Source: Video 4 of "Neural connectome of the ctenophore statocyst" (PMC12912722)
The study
The authors reconstruct the cells and synapses of the aboral organ, which contains the gravity sensor, of the comb jelly Mnemiopsis leidyi by volume electron microscopy, and film the beating of its balancer cilia in live larvae.

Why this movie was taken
It is one of a set comparing balancer cilia on the two sides of the organ, in two viewing planes. A 5-day-old cydippid larva is held under a coverslip, aboral organ upward, on a microscope with a vertical stage. Imaging is differential interference contrast with 850 nm strobe light; there is no fluorescent marker. Left panel: sagittal-plane view. The statocyst is a cavity enclosed by dome cilia; inside, the statolith, a cluster of lithocytes, rests on balancer cilia. Arrowheads mark the two balancer bundles analysed. Right panel: kymographs of the left and right bundles, time running downward (arrow, 2 s); according to the caption, a white line marks the current moment. Recorded at 100 frames per second, shown at 0.3× speed; the exact interval between frames in this file is unsure. Scale bar 50 µm.

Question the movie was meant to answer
How do the balancer cilia on the two sides move over time, and how does their activity compare?

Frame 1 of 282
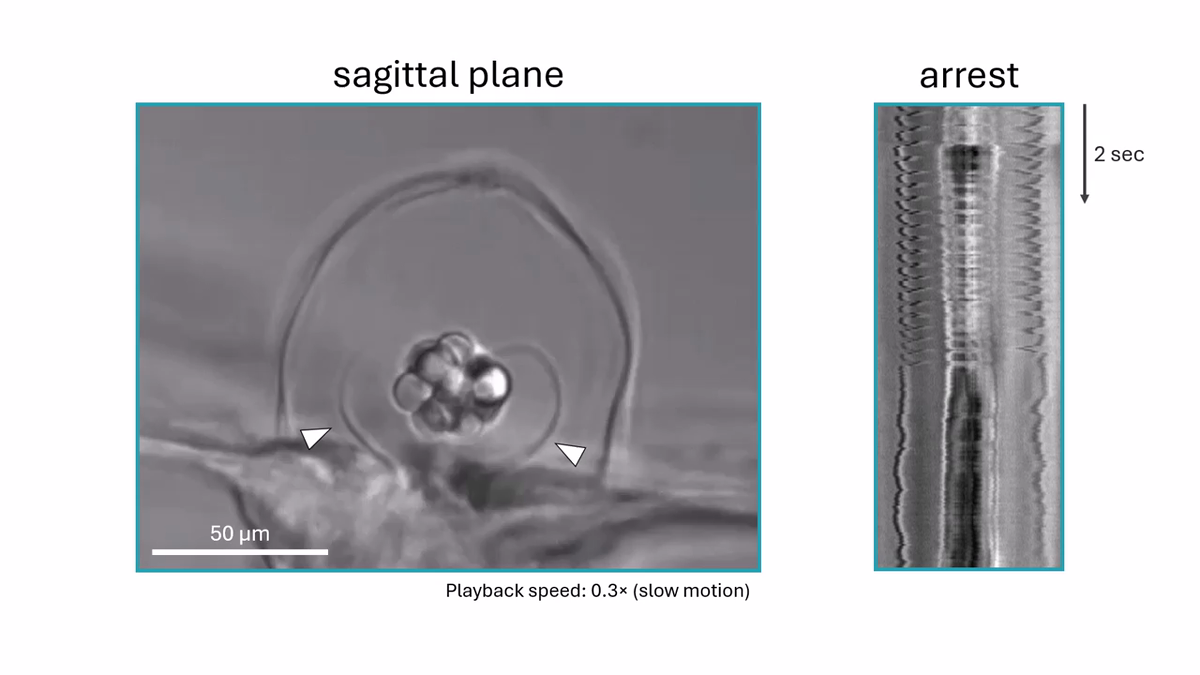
The aboral organ of this young comb jelly is its gravity sensor and the pacemaker for its locomotion. Lithocytes, cells carrying dense mineral concretions, cluster into the statolith, which rests on motile, mechanosensitive balancer cilia rooted in the epithelial floor, while dome cilia enclose the fluid-filled chamber. In pelagic ctenophores the statolith and balancers are needed to sense gravity, and ciliated grooves link the organ to the comb rows [PMC10826244]. In ctenophores generally, tilt is thought to shift the statolith's weight among four balancers and change each one's beat rate, which steers the animal. Here the larva is held aboral side up, so the test is whether the two sides change activity together without an imposed tilt. Matched changes would favour a shared signal, probably from the nerve net, over separate mechanical responses.

At this moment the statolith sits near the midline, held above the floor, and both bundles arch outward from their bases. The right one can be followed hooking over to the lithocytes. The left fades beside them, probably because its distal part leaves the thin focal plane. One frame cannot show motion, but the start of the kymograph has zigzags on both sides, so both balancers are beating. Its 2 s arrow spans about 59 frames, roughly 0.03 s each, and all times here use that scale. If every frame is instead one exposure of the 100 per second recording, as the 0.3× label implies, all durations are about 3.3 times shorter and all rates higher by that factor.

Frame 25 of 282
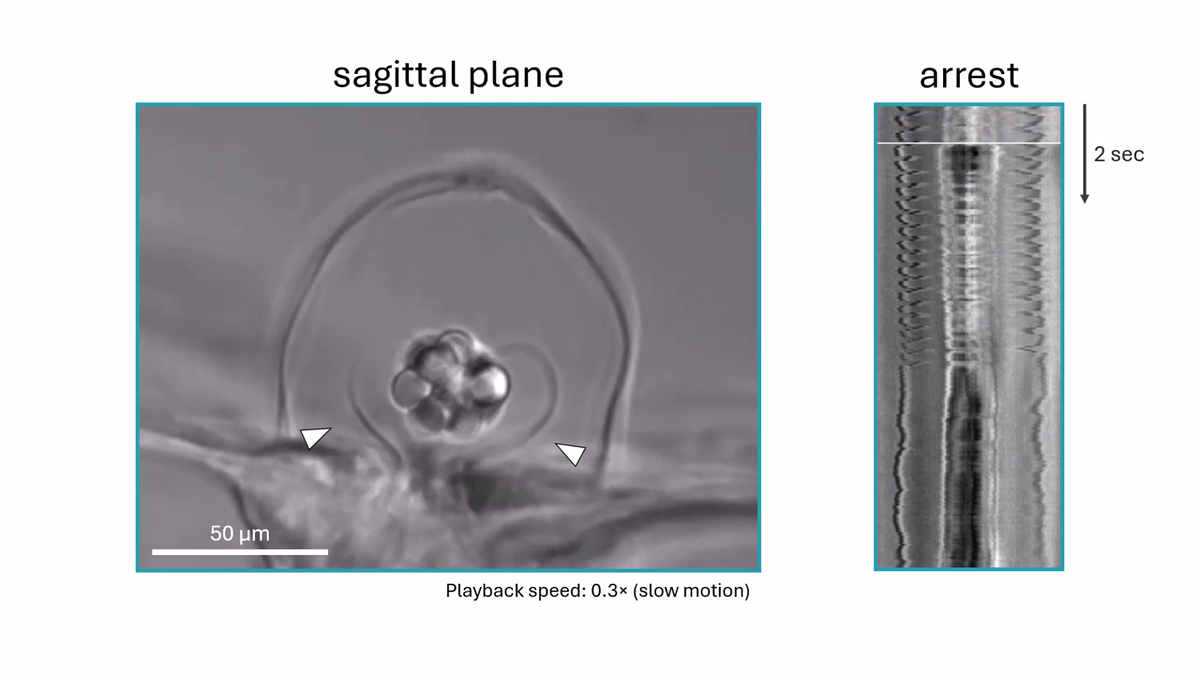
Both balancers are in their active state, beating while they carry the statolith. Each makes three inward strokes in this interval of about 0.8 s, one every 0.3 s or so, and the two sides stroke within about one frame of each other each time. In each left stroke the lower shaft swings roughly 6–7 µm toward the lithocytes within a frame or two, then returns over about 0.1 s. The right lower shaft swings 5–8 µm, although the upper part of its arch moves much less, so the stroke is mostly a bend near the base. In motile cilia generally, dynein motors slide the microtubule doublets to drive such bends.

Both bundles are inward at the end, in the third stroke. The lithocyte cluster shifts by less than a micrometre overall and keeps its arrangement, probably because several flexible bundles share its mass and the fluid damps it.

The left bundle's distal part stays faded through successive beats, so beat phase does not explain why the two arches look different. The viewing plane is the likelier cause, though unequal loading is possible.

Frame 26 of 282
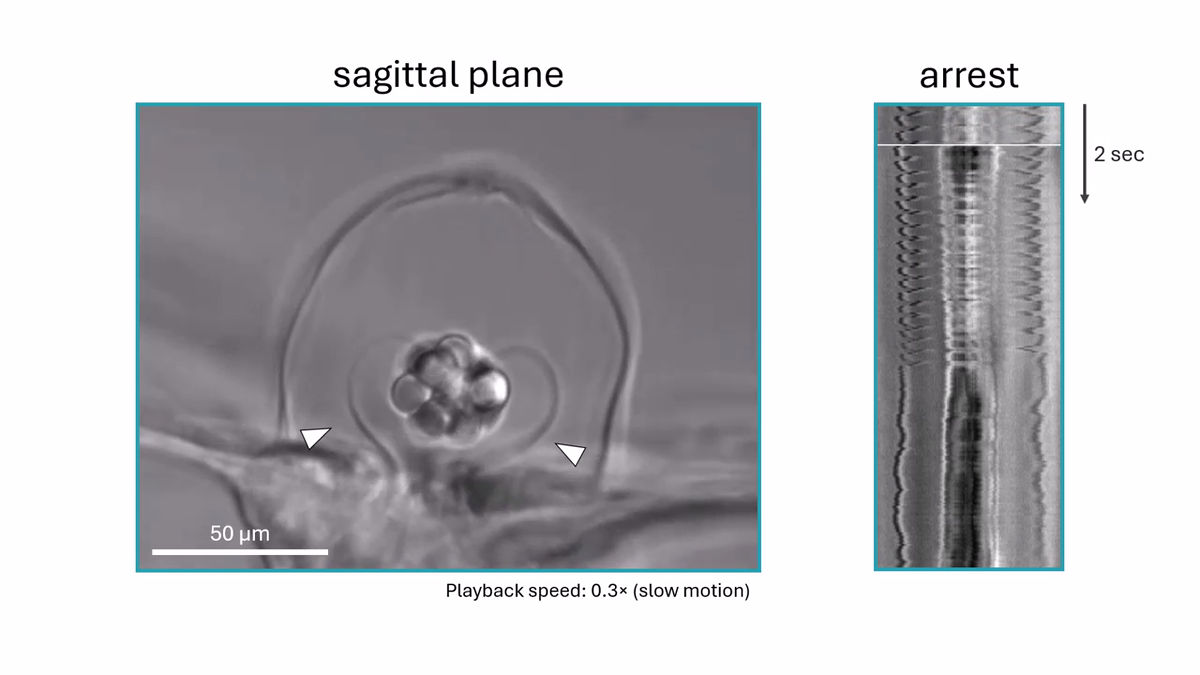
Both balancers are returning outward from the stroke they have just made. Over roughly 0.03 s the left lower shaft moves about 2.5 µm away from the lithocytes, and the right lower shaft moves about 2 µm outward too, although the top of the right arch barely changes. The two sides are therefore at nearly the same beat phase, with dynein-driven bending reversing in both.

The left bundle's distal part, which had faded beside the statolith, can now be followed arching over to the lithocytes. The left bundle therefore hooks like the right one, and focus explains much of the earlier difference.

The whole organ also begins to shift. The dome and the floor each move about 0.6 µm in the oral direction, and the lithocytes sink about 1.2 µm, roughly half of it with the organ and the rest relative to it. The sinking is expected as both strokes relax. The movement of the whole organ is probably a small movement of the larva's body, and the reappearing left tip may come from the same movement carrying it into the focal plane.

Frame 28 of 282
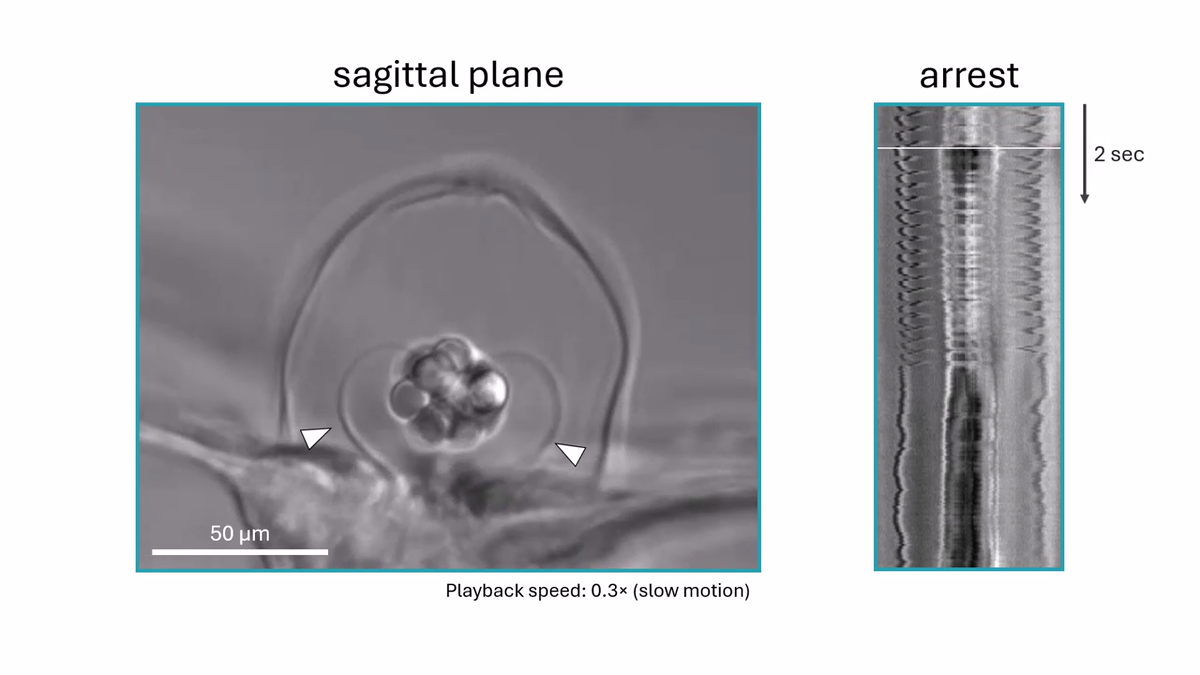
Both balancers complete their return to the outward posture. Over about 0.06 s the left lower shaft bows another 4–5 µm away from the lithocytes, and the right lower shaft moves outward by 2–5 µm depending on the height along it, while both bases stay anchored in the epithelial floor. Dynein sliding along axonemes that move together as one bundle probably drives each return. The two sides finish the stroke together, so they share timing here as well as an active state.

The whole organ is still moving. The dome and floor shift by about another 0.5 µm toward the oral side, the lithocytes sink almost a micrometre, and the left arch becomes traceable all the way to them. The kymograph's statolith track darkens abruptly at this time. Its sampled line crosses the lower edge of the cluster, so a descent of a couple of micrometres can change its contrast without any rearrangement of the cells. The disturbance is thus a real but small movement of the organ and its statolith, probably a twitch of the body, and neither balancer has stopped in response.

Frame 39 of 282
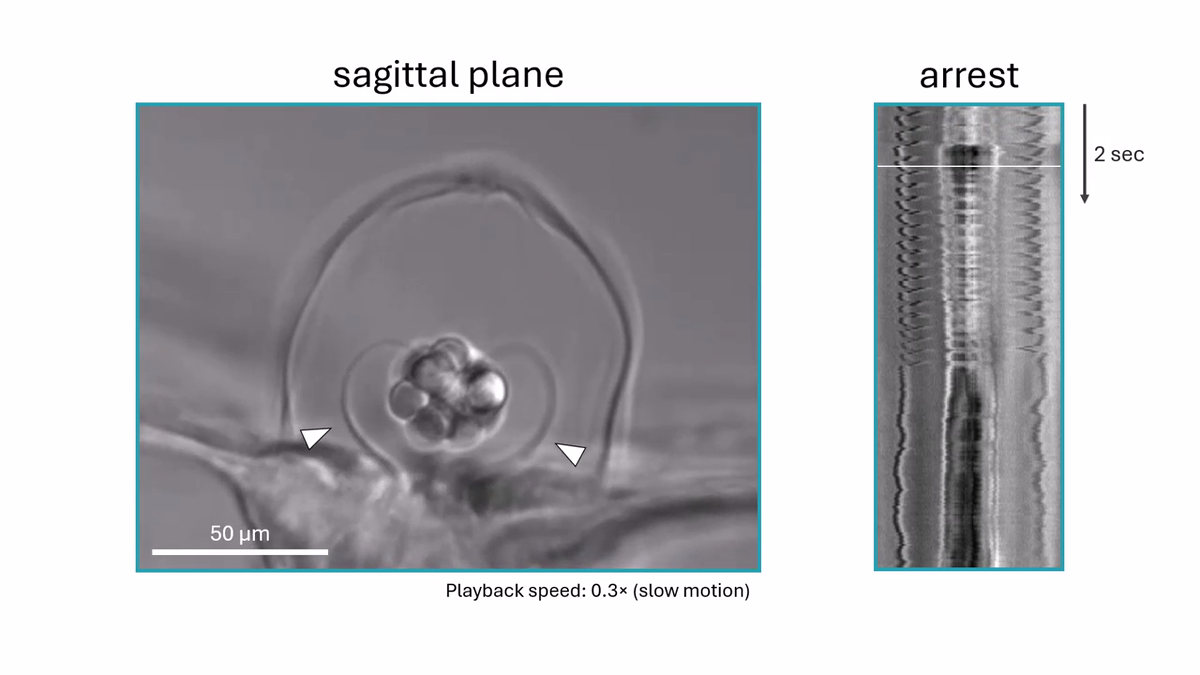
Both balancers go on beating, and in this interval they stroke together. Over about 0.36 s the left bundle stays bowed outward at first, its lower shaft swings about 5 µm toward the lithocytes, and then it bows out again and starts slowly inward. The right lower shaft strokes inward in the same frame, by 5–7 µm, and recovers in the same frame. The right arch moves less near its top, so its stroke looks small only when judged there. Shared timing could come from a common pacemaking input or from mechanical coupling through the statolith, and one cycle cannot separate them.

The lithocytes keep their arrangement and net position, after rising about half a micrometre during the shared stroke. That fits inward strokes pushing the load slightly away from the floor. The small movement of the whole organ just before has not interrupted either side.

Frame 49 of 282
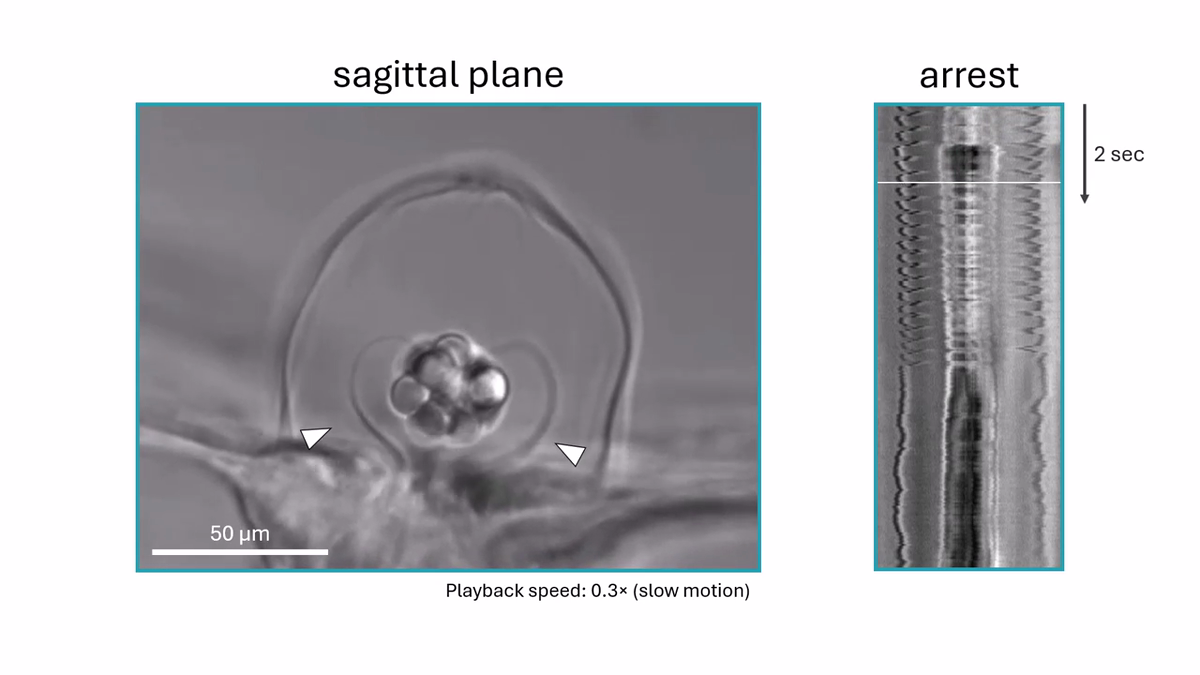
Both balancers complete roughly another cycle, about 0.25 s long, and still beat nearly in step. They swing toward the lithocytes, bow outward together and linger there for about 0.15 s. By the end the left lower shaft has swung 5–6 µm inward again, while the right is only starting to follow. The offset is about one frame, and the right began the earlier inward stroke about one frame sooner, so neither side consistently leads. Each bundle's dynein probably drives its own strokes, while a common drive or the shared statolith keeps them close.

The right balancer's first stroke here is one of its largest, 5–8 µm at the lower shaft, so it is not the weaker side.

The statolith ends about a micrometre farther from the floor as the new inward strokes begin, with much less movement of the floor itself, consistent with the strokes pushing the load up.

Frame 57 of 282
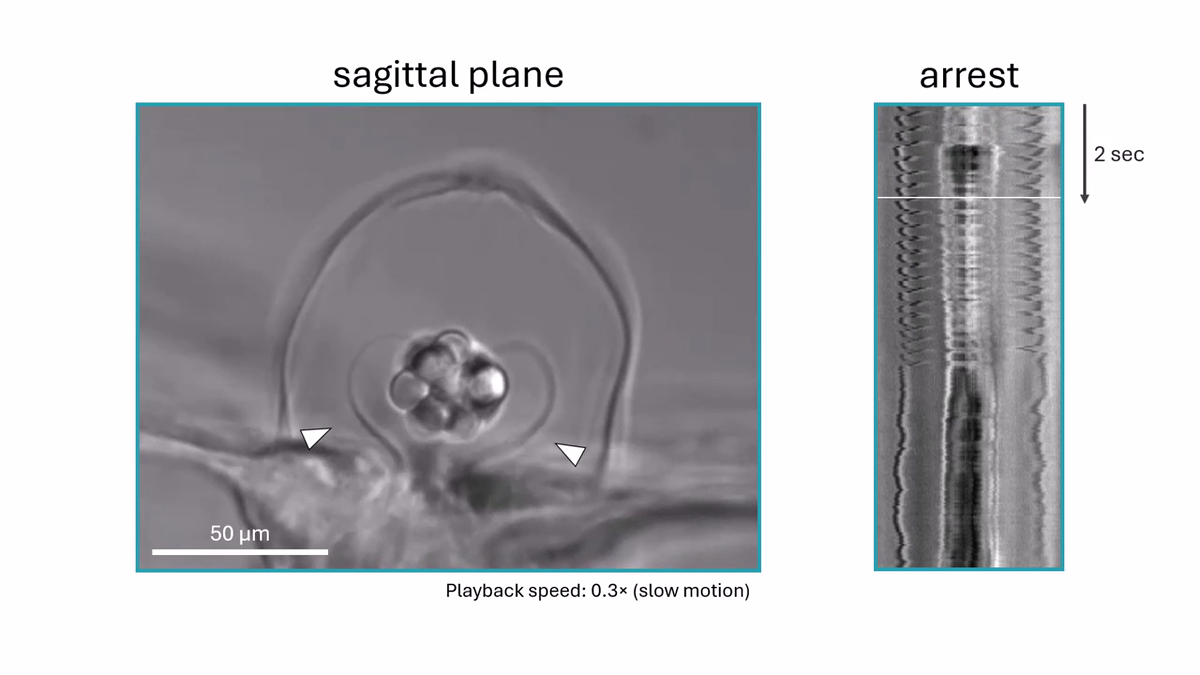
Both balancers complete another beat of about a quarter second, and its shape is uneven: a swing toward the statolith within about one frame, a return outward within a few hundredths of a second, then an outward dwell of roughly 0.15 s. The kymograph's pointed, inward-directed teeth on both sides match this. The dynein-driven inward bend is therefore probably the quick, active phase, with the outward posture as the rest between strokes, although these frames cannot show which phase produces more force.

At the end both lower shafts are inward again. The left entered its stroke one frame before the right, which is now fully inward. An offset that small is at the limit of the frame interval and reversed sign a few beats ago, so the two sides are best described as stroking together.

The lithocytes rise about a micrometre with the new strokes while the floor stays nearly still, consistent with the balancers slightly lifting their load.

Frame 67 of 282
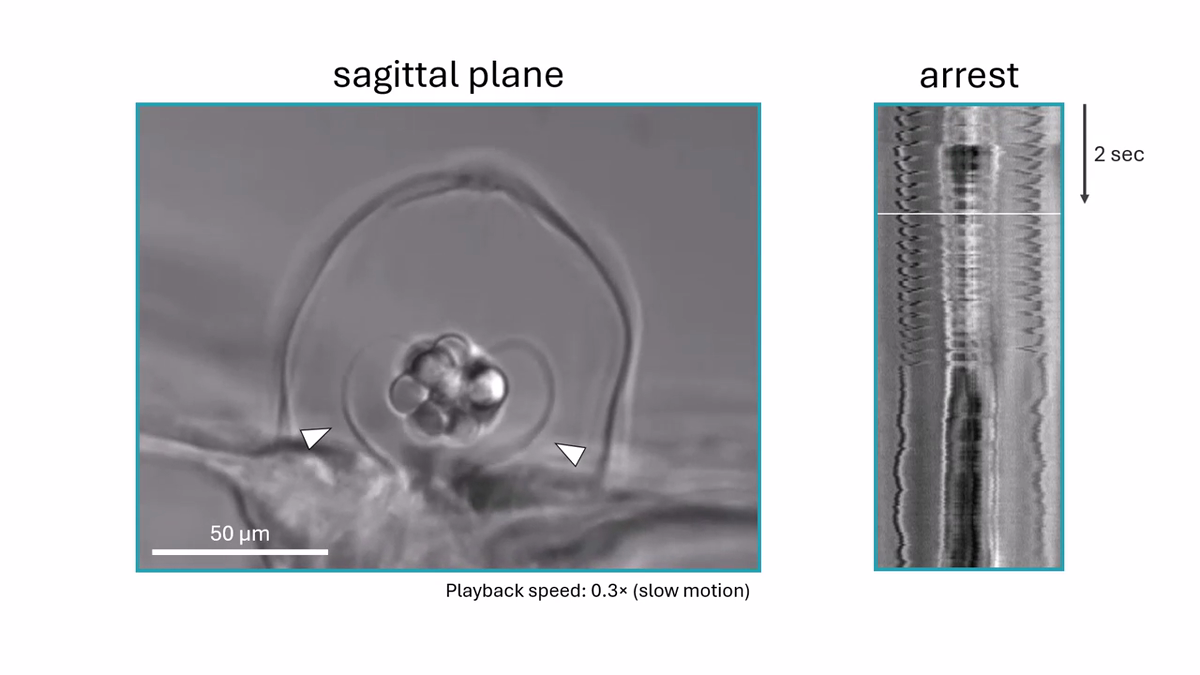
Both balancers complete another beat of about a quarter second, keeping the same rhythm. The left bundle returns outward within about 0.06 s, stays there for roughly 0.15 s, then makes another brief inward stroke and is back outward by the end. The right bundle starts its own inward stroke in the same frame as the left and recovers slightly later, so it is still partly inward at the end. The two sides are therefore triggered together in this beat and differ in how fast they return. Matched starts could come from a shared drive reaching both sides at once, or from mechanical coupling through the statolith.

The lithocyte cluster sinks about a micrometre as the first stroke relaxes, rises with the next inward stroke and sinks again afterward. That repetition strengthens the idea that inward strokes slightly lift the load.

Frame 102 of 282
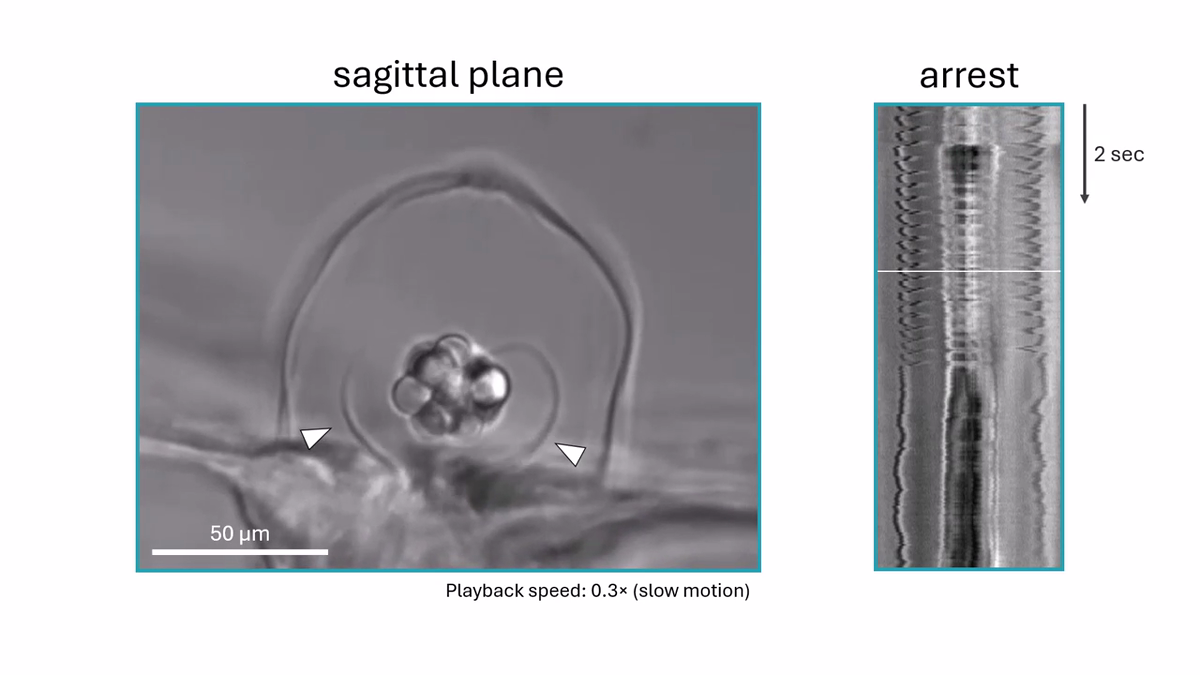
Both balancers sustain the same active state, each making four strokes in about 1.2 s, or roughly 3.5 per second. The dynein-driven cycle keeps running on both sides.

Their timing starts to separate. The first pair of strokes begins together, but in the next three the right follows the left by about two frames, or 0.07 s. Both still make one stroke per cycle, so this is a phase delay on the right while the rates remain matched. A small difference in the two bundles' own rates, only partly corrected by coupling or a shared drive, could produce it. By the end both are bowed outward, the posture between strokes.

The lithocytes keep their arrangement and shift about half a micrometre toward the right balancer, so no growing load imbalance is evident.

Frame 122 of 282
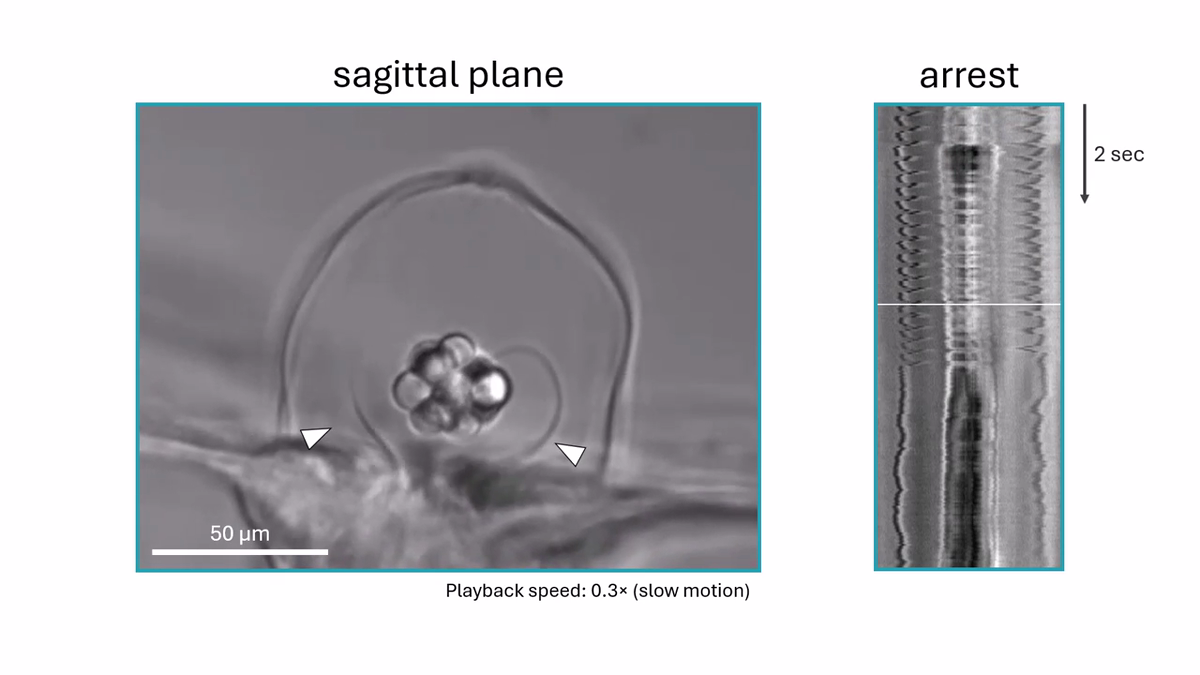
Both balancers are still active, but they no longer keep step. Over about 0.66 s the left makes three strokes and the right only two. The right's delay behind the left grows from about 0.1 s to nearly 0.2 s, so its second stroke falls almost midway between two left strokes, and it is back outward just as the left swings in again. The left cycle lasts about 0.25 s and the right about 0.3 s. Two dynein-driven oscillators running at slightly different rates would drift apart in this way, so neither the left stroke nor the shared statolith forces the right bundle to follow.

The strokes themselves remain large, 6–8 µm at the left lower shaft. The left's distal part becomes hard to follow, probably because it leaves the focal plane.

The lithocytes move by less than a micrometre, but toward the end the cluster and the dome both begin to look different, which suggests that the organ is slowly tilting or moving through the focal plane.

